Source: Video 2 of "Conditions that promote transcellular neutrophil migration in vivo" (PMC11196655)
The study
The authors use 3D intravital confocal microscopy of venules in mouse omentum and cremaster muscle to study the routes by which neutrophils cross the endothelium, through junctions (paracellular) or through the endothelial cell body (transcellular). They compare wild-type mice with mice whose VE-cadherin is replaced by a VE-cadherin-α-catenin fusion.

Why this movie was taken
It is the wild-type overview of one omental venule segment, filmed about 3 h after intraperitoneal injection of 50 ng IL-1β. Red is PECAM-1 (CD31), labelled by intravenous antibody to show endothelial junctions; green is LysM-EGFP, labelling neutrophils. Single panel, rendered from confocal z-stacks. White arrowheads are sites marked by the authors. Stacks are stated to be about 30 s apart for about 20 min; the printed clock runs from 0:00:00 to 0:19:37. Playback is 24 frames per second. The printed scale bar reads 20 µm (the legend says 15 µm). Venules analysed in the study were 60–85 µm wide.

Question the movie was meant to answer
Do neutrophils leave this venule segment during the recording and, if so, where relative to the endothelial junctions?

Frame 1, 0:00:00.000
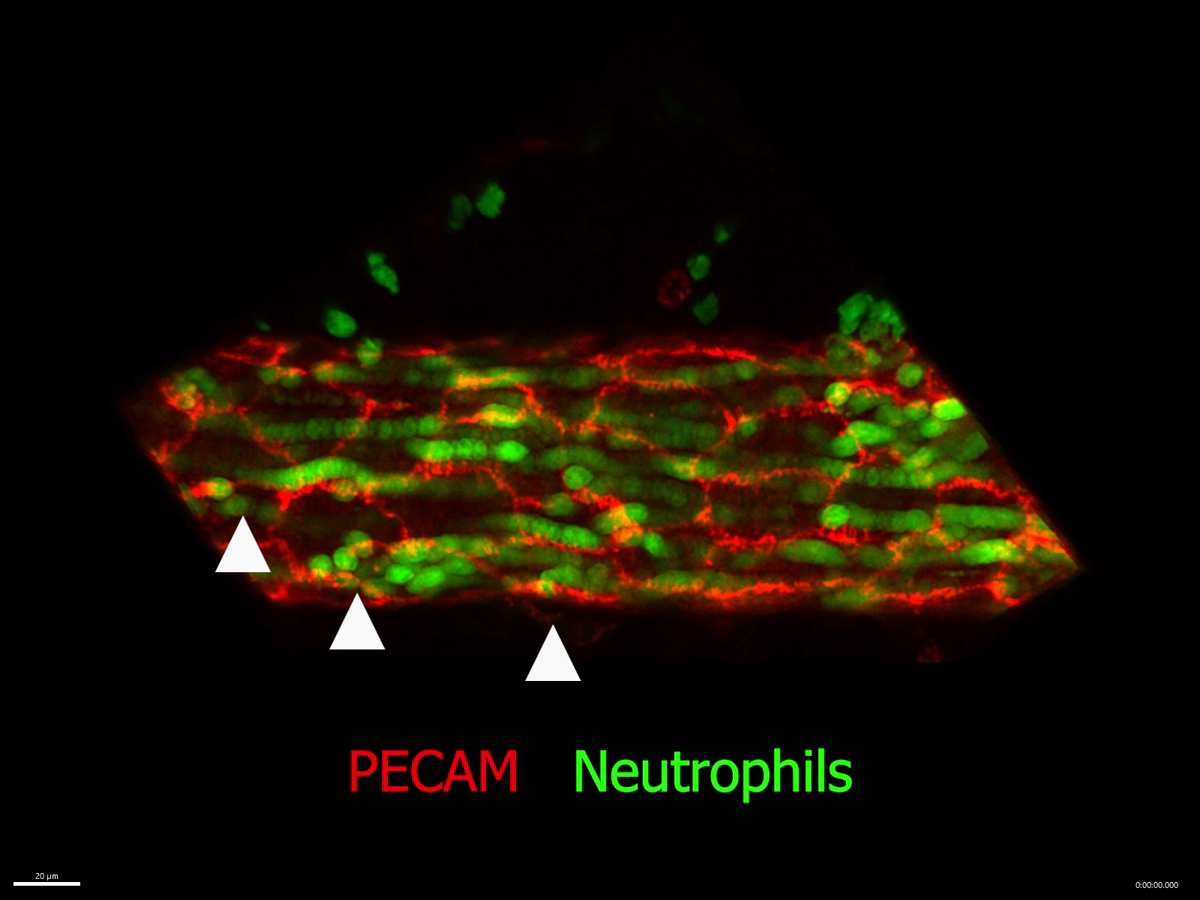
This omental venule is an inflamed postcapillary vessel recruiting neutrophils from flowing blood. PECAM-1 outlines the endothelial cells as a net of borders, with many cells elongated along the vessel axis. From other work, IL-1β makes endothelium display selectins, ICAM-1 and chemokines; neutrophils then roll, arrest through β2 integrins, crawl and cross the wall, either by parting a VE-cadherin junction or through an endothelial cell body. This wild-type vessel keeps its normal, openable junctions and is the reference for the VE-cadherin-α-catenin mice. The recording asks whether neutrophils leave here, and where relative to those borders.

About 3 h after IL-1β, recruitment is already well under way. LysM-EGFP neutrophils crowd the vessel. Many appear as beaded trains along its axis, which are probably single rolling cells caught at successive positions as the stack was scanned, so beads should not be counted as cells. Separate, sharply rounded neutrophils are more likely arrested, including a group near the middle arrowhead. Several neutrophils already lie in the tissue along one flank, probably from earlier exits, whereas the tissue beside the arrowheaded wall has almost none. Overlap with PECAM-1 in this projection cannot yet show that any cell is crossing.

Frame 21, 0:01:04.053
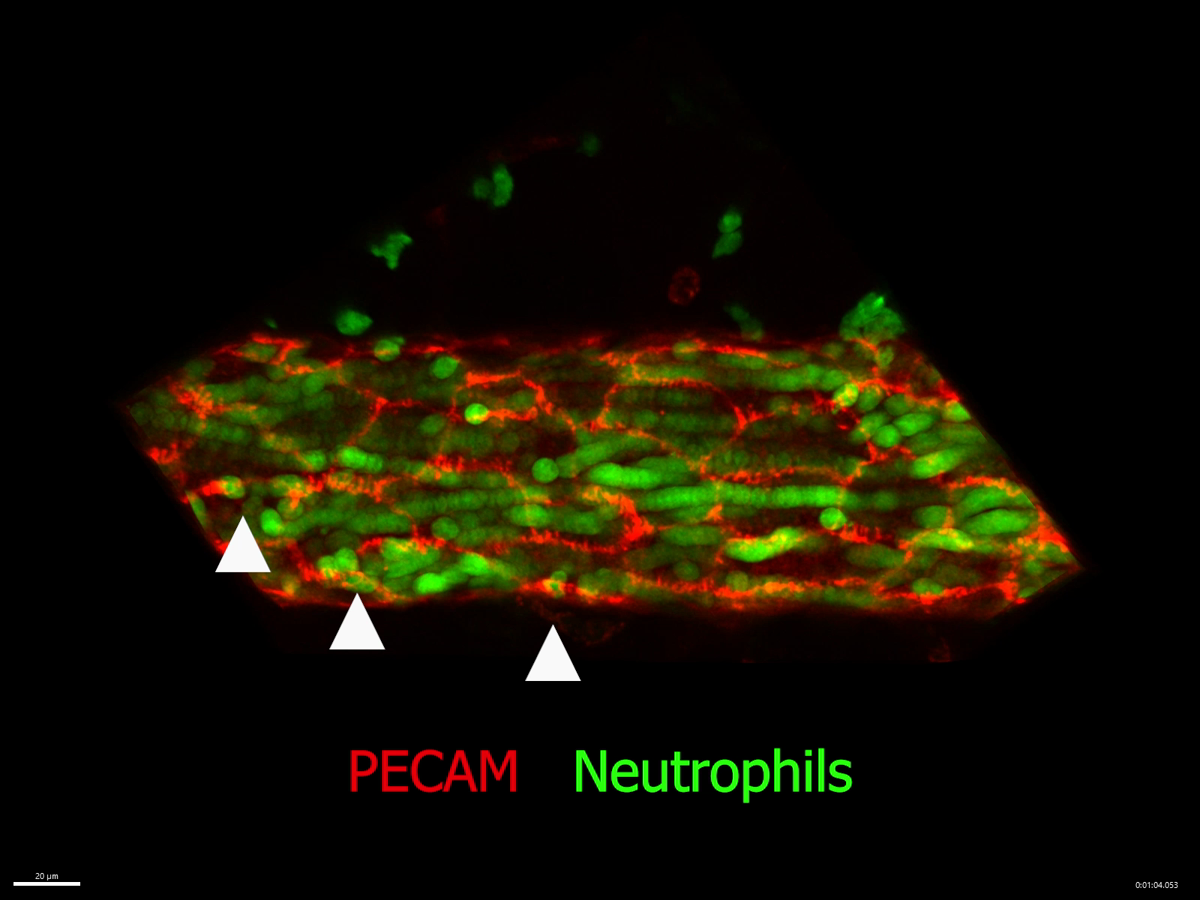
The venule is separating its neutrophils by adhesion: most keep passing while a few hold. The beaded trains are replaced almost completely from one stack to the next, about 30 s apart, while the PECAM-1 borders keep their pattern. This supports the earlier reading of rolling cells. Rounded neutrophils persist beside the middle arrowhead and at a border farther along the vessel, as expected if activated β2 integrins hold them against flow.

The arrowheaded junctions already look disturbed. At the left arrowhead a round neutrophil straddles a narrow gap in the PECAM-1 border, and at the middle one an elongated gap, about 2–3 µm long, lies under part of the group. At the right one a small LysM-EGFP focus stays on the junctional line at the vessel edge, partly ringed by PECAM-1. Gaps within a labelled border fit junctions parting as neutrophils push in, because a cell resting on top should not remove the label. The tissue beyond is still empty, so no exit is complete.

Neutrophils already outside the opposite wall are actively migrating: one becomes lobed and moves several micrometres away from the vessel, beyond the small tissue drift, probably by actin-driven protrusion.

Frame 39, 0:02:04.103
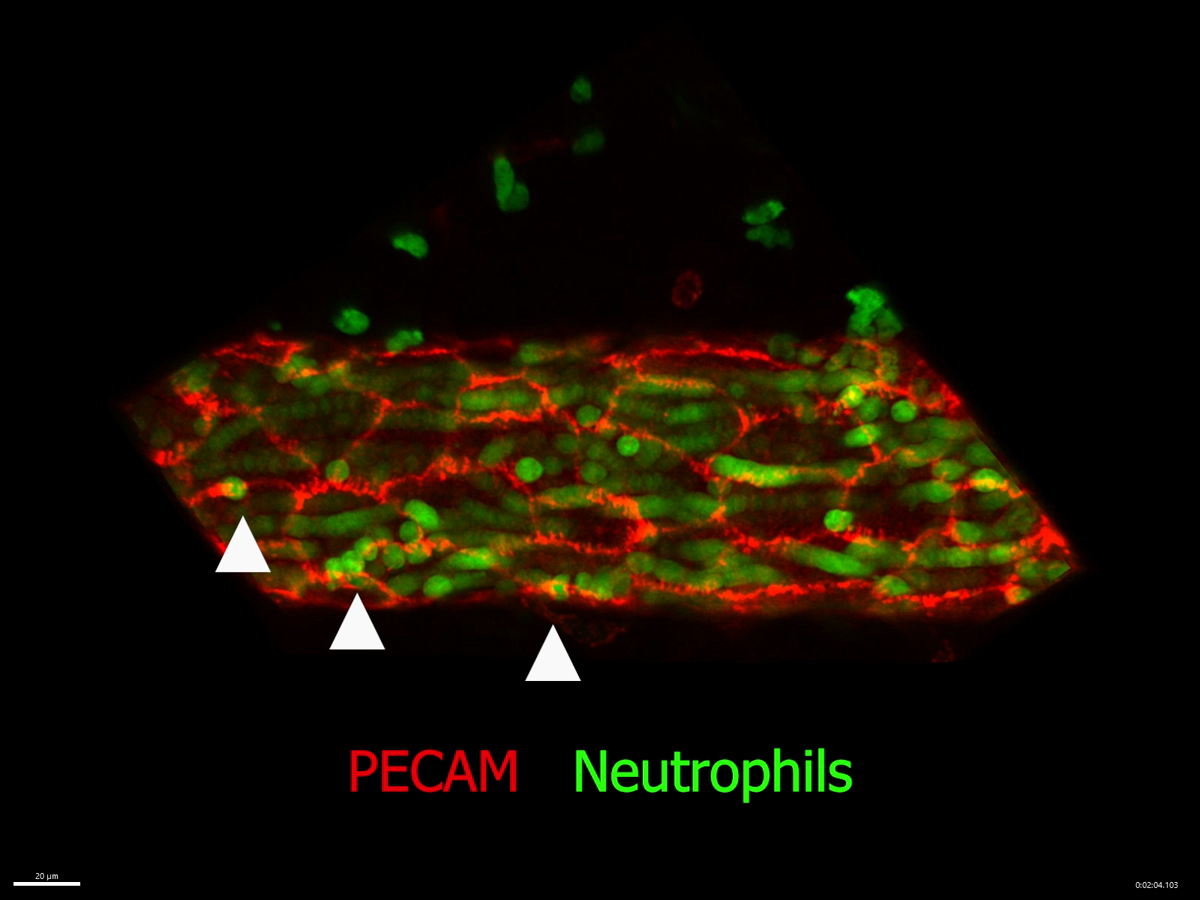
The venule now shows arrested neutrophils beginning to crawl, a step that from other work depends largely on Mac-1 binding ICAM-1 and takes them to exit sites. One round neutrophil in mid-vessel shifts about 5 µm along the wall in a minute, slow enough for crawling, while another farther along barely moves relative to the endothelium. A bright cell that had looked settled on a border is gone by the next stack, so some holds are brief.

The first candidate exit is at the unmarked wall: a neutrophil overlapping the PECAM-1 edge flattens and comes to lie on its tissue side, while a neighbour outside stays put. It may have just finished crossing, or was already outside and moved; this projection cannot decide, or give a route.

At the arrowheads, the left neutrophil and right focus stay at their junctions and the middle group rearranges, with no exit. Tissue neutrophils keep migrating: the lobed one becomes compact, and a pair moves farther from the vessel.

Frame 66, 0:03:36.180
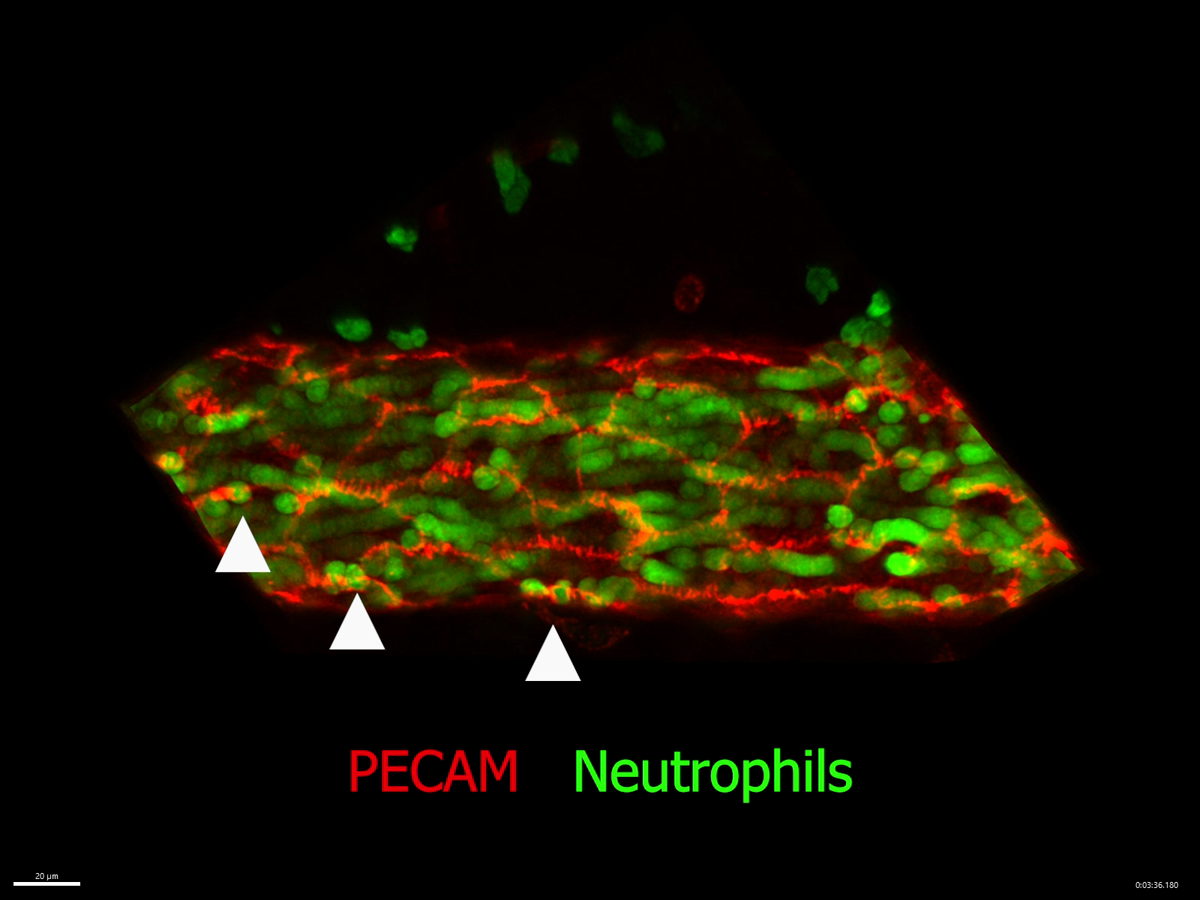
The venule is beginning to let neutrophils into its junctions while most cells still pass by. Beaded trains turn over with each stack, while a neutrophil resting on a border far along the vessel stays within about 2 µm, consistent with integrin-mediated arrest. At the right arrowhead a second neutrophil joins the first, whose PECAM-1 ring now encloses a gap of roughly 1.5–2 µm filled with LysM-EGFP. PECAM-1 is missing inside the ring, so the junction itself is probably opening; a cell merely overlying it would leave the line intact. At the middle arrowhead the group thins to a few rounded cells over a border gap of about 3 µm, and the left neutrophil still straddles its narrow gap. The tissue beyond stays empty.

The candidate exit at the opposite wall is now a two-lobed cell still hugging the outside, so whether and how it crossed remains unresolved.

Farther out, two tissue neutrophils each cover roughly 20 µm in 1.5 minutes, fast amoeboid migration, while neighbours barely move. One belongs to the pair that had been leaving and now heads back toward the venule, so tissue migration is not simply outward; its partner is no longer in view.

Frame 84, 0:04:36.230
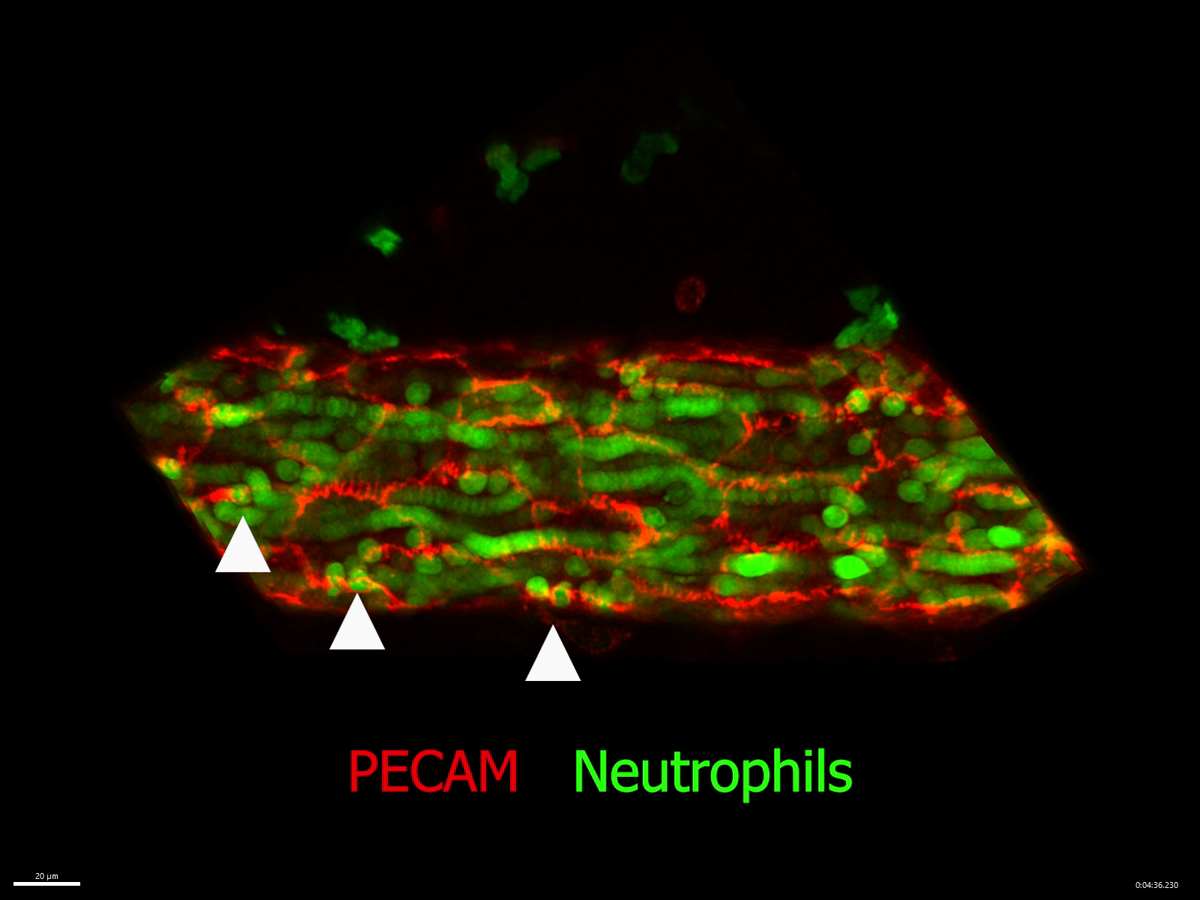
Outside the venule, tissue neutrophils are now gathering into small clusters. One near the unmarked wall, probably the cell that had turned back, stretches out and travels about 12 µm in a minute to join neutrophils already against the vessel. The two-lobed candidate slides along the outer wall to meet its neighbour, and another pair farther out also comes together. In other tissues, neutrophils draw each other in with LTB4. That could be at work here, though shared tracks or overlap in projection could look the same.

Inside, adhesion ranges from fixed to mobile. Two rounded neutrophils on borders at the far end stay within about 2 µm, while one very bright cell, if it is the same one, moves about 16 µm along the wall, consistent with crawling.

At the right arrowhead, the ringed neutrophil holds at its junction. The middle group rearranges again, and no cell appears beyond that wall.

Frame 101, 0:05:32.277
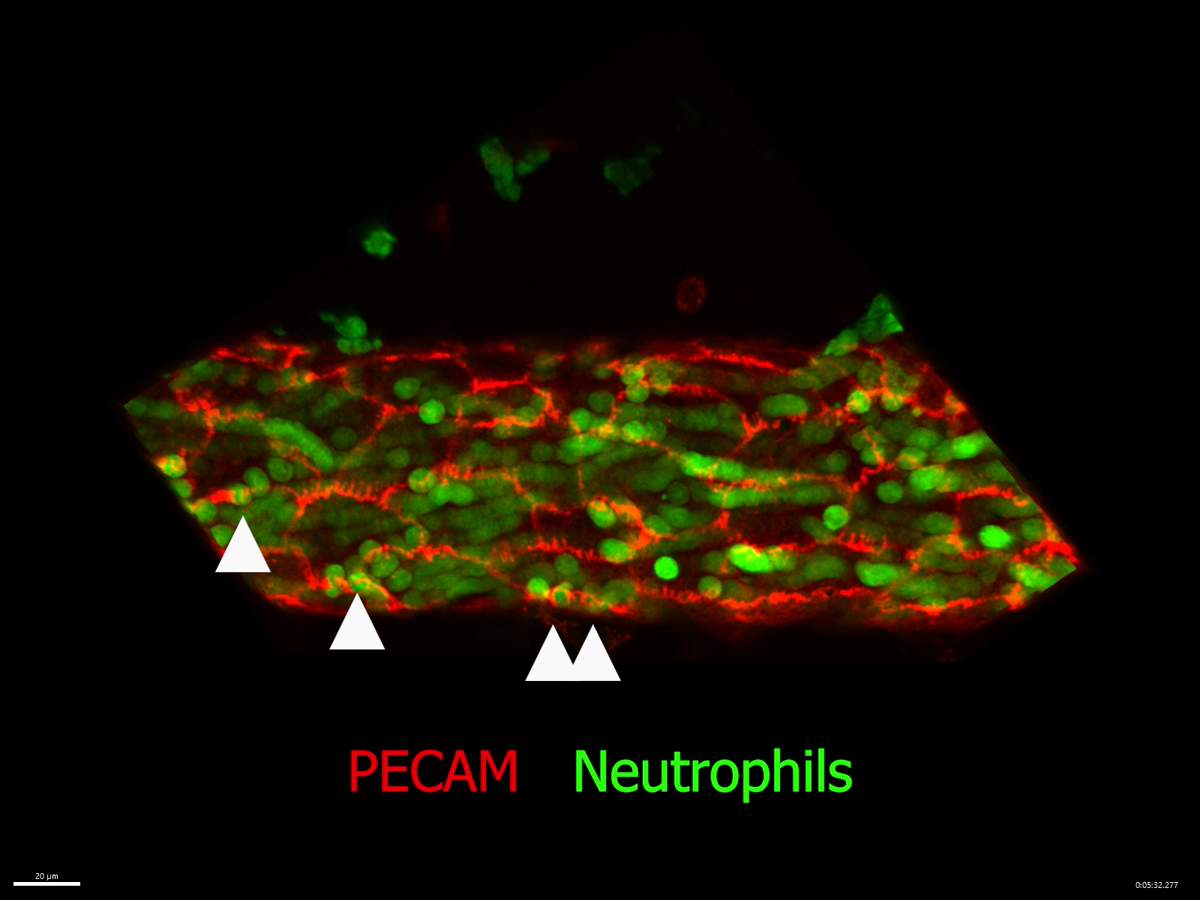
The venule now has two neighbouring candidate exit sites along one stretch of junction. At the right-hand arrowhead, the LysM-EGFP neutrophil holds its place in a PECAM-1 gap of about 2 µm. Roughly 9 µm along, where the authors add an arrowhead, neutrophils overlap the PECAM-1 line, which is breaking into a row of smaller gaps. In other venules, neutrophils leave repeatedly at hotspots, which uneven endothelial ICAM-1 helps to place (PMC9827561); that could explain this pairing. The middle arrowhead's gap also stays open, at about 3 µm. No cell body appears in the tissue beyond, so none of these sites shows a completed exit.

Inside, the long trains give way to rounded cells and short ovals, with several against borders in mid-vessel. Rolling may have slowed as more cells arrested, or flow may have dipped. Only one new stack separates these views, so how long these holds last is unknown.

Outside the opposite wall, one cluster becomes more compact, while a neutrophil in the other lies stretched along the vessel edge. They stay together, favouring real local gathering over chance overlap, without proving LTB4 signalling.

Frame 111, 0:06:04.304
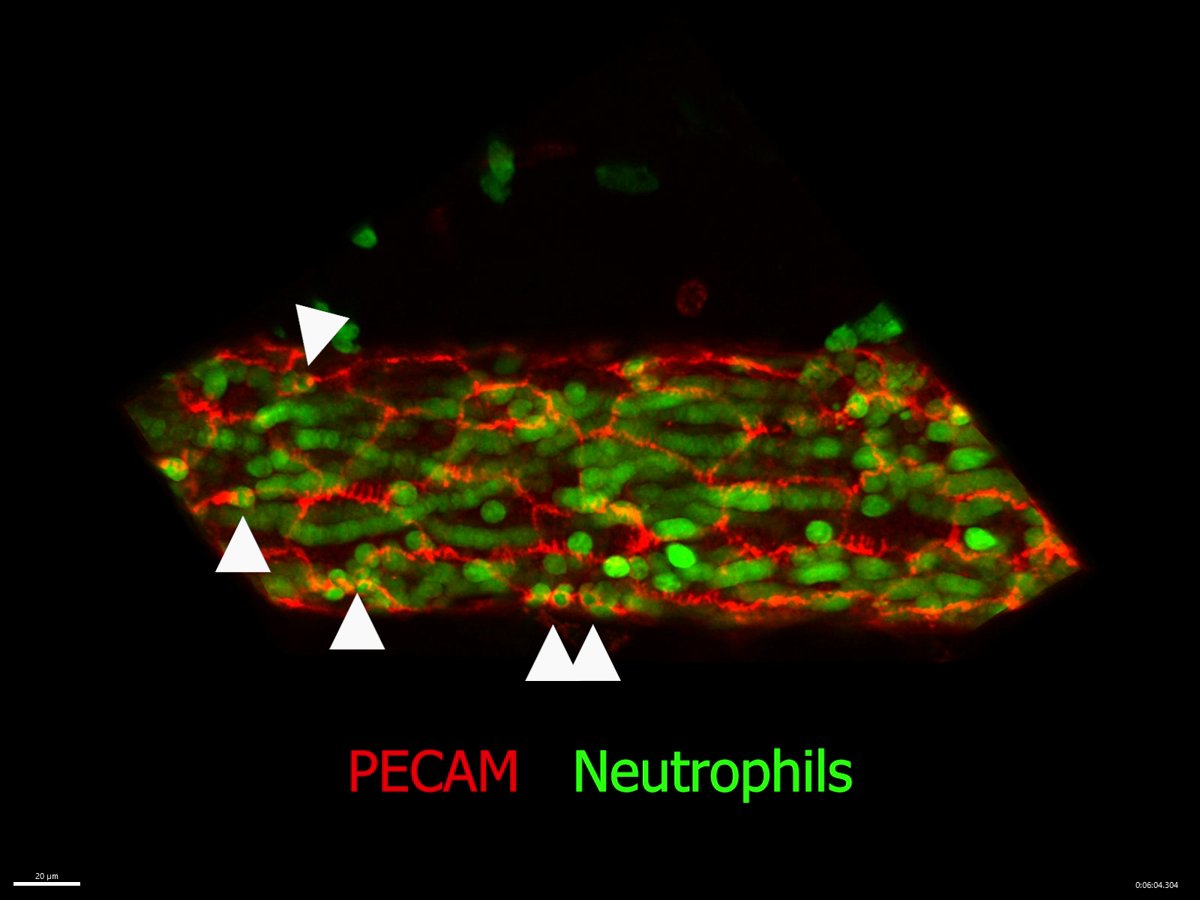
The venule now has PECAM-1 pores about 3 µm wide at both neighbouring sites on the lower-populated wall. LysM-EGFP fills both, where the second site had only small breaks in the line. Each pore lies within the junctional border, with PECAM-1 on both sides, so a junction parting around neutrophils side by side fits better than a pore through a cell body. In other venules a transient CD31 pore marks entry into the junction (PMC6303217). No separate cell body lies in the tissue beyond.

On the opposite wall, the authors now mark a border close to the outside cluster. A small neutrophil signal overlaps PECAM-1 there, but no gap or passage can be resolved so close to the vessel edge.

Inside, some beaded trains return, yet rounded cells stay more prominent than in the first five minutes. Several rounded neutrophils shift about 4–6 µm the same way along the vessel while endothelial borders stay fixed, and one very bright neutrophil, if it is the same cell, moves about 10 µm per stack, consistent with crawling or flow-assisted creep. In the tissue, one spiky neutrophil rounds up and another elongates and turns, probably by actin remodelling.

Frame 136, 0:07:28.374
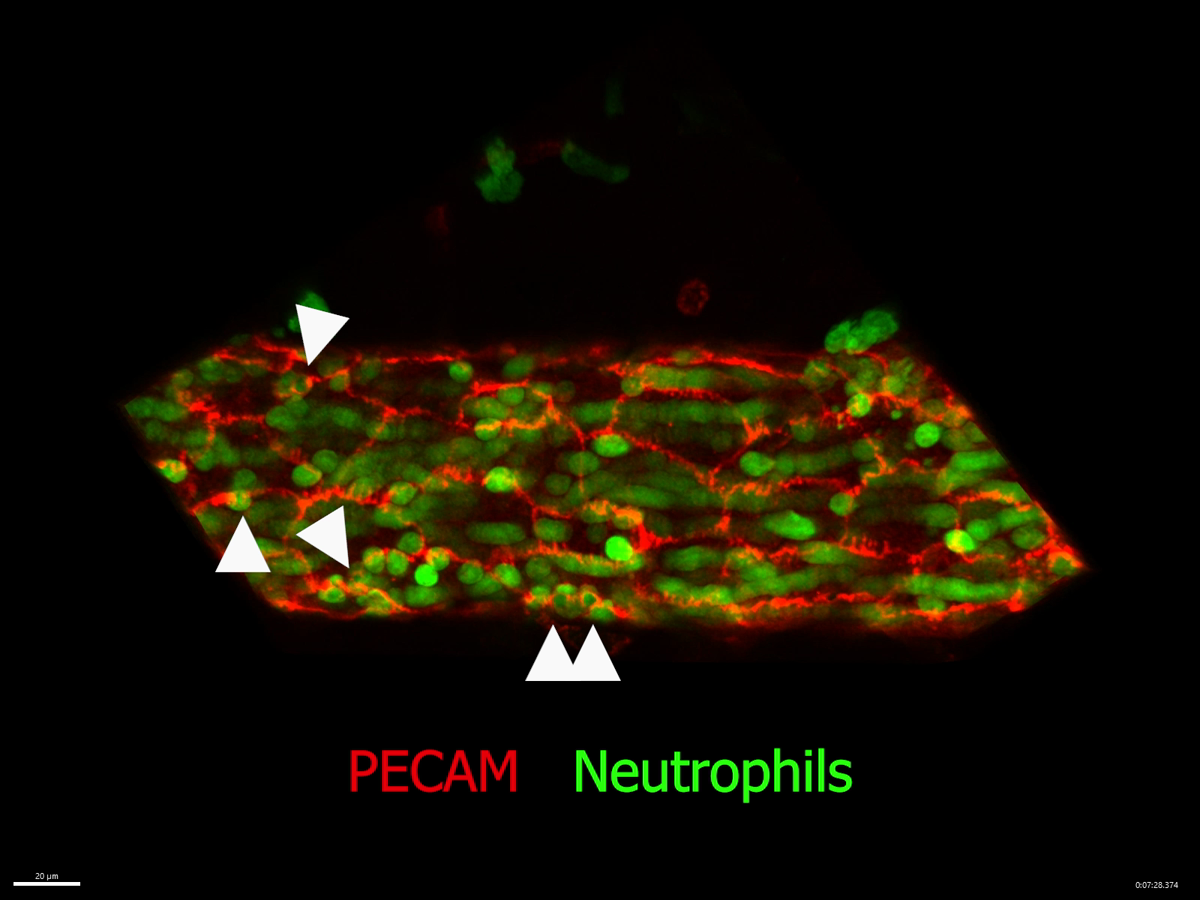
The venule now gives its first good evidence of a neutrophil getting through the endothelium. At the middle arrowhead, the PECAM-1 gap that had held LysM-EGFP since the start closes into a continuous border, and the authors withdraw their mark. A neutrophil lies between that border and the vessel's outer edge, faintly overlaid by PECAM-1. This fits a paracellular crossing that ends beneath the endothelium, where pericytes and basement membrane can hold cells in other venules; projection cannot prove the depth. The authors now mark a small new pore only about 4 µm from the closed gap.

At the neighbouring pair, both pores widen slightly, to about 3–3.5 µm, with LysM-EGFP still inside. A flattened body begins to show on the tissue side of the right pore while it is open, as expected if the neutrophil is passing through.

A loose group above the new mark becomes a patch of rounded cells, consistent with local capture. The marked cell on the opposite wall stays at its border without visible passage.

Outside, one tissue neutrophil stretches and advances roughly 10 µm, while the far-end cluster reshapes but stays together. A small tissue neutrophil disappears, probably by leaving the imaged volume.

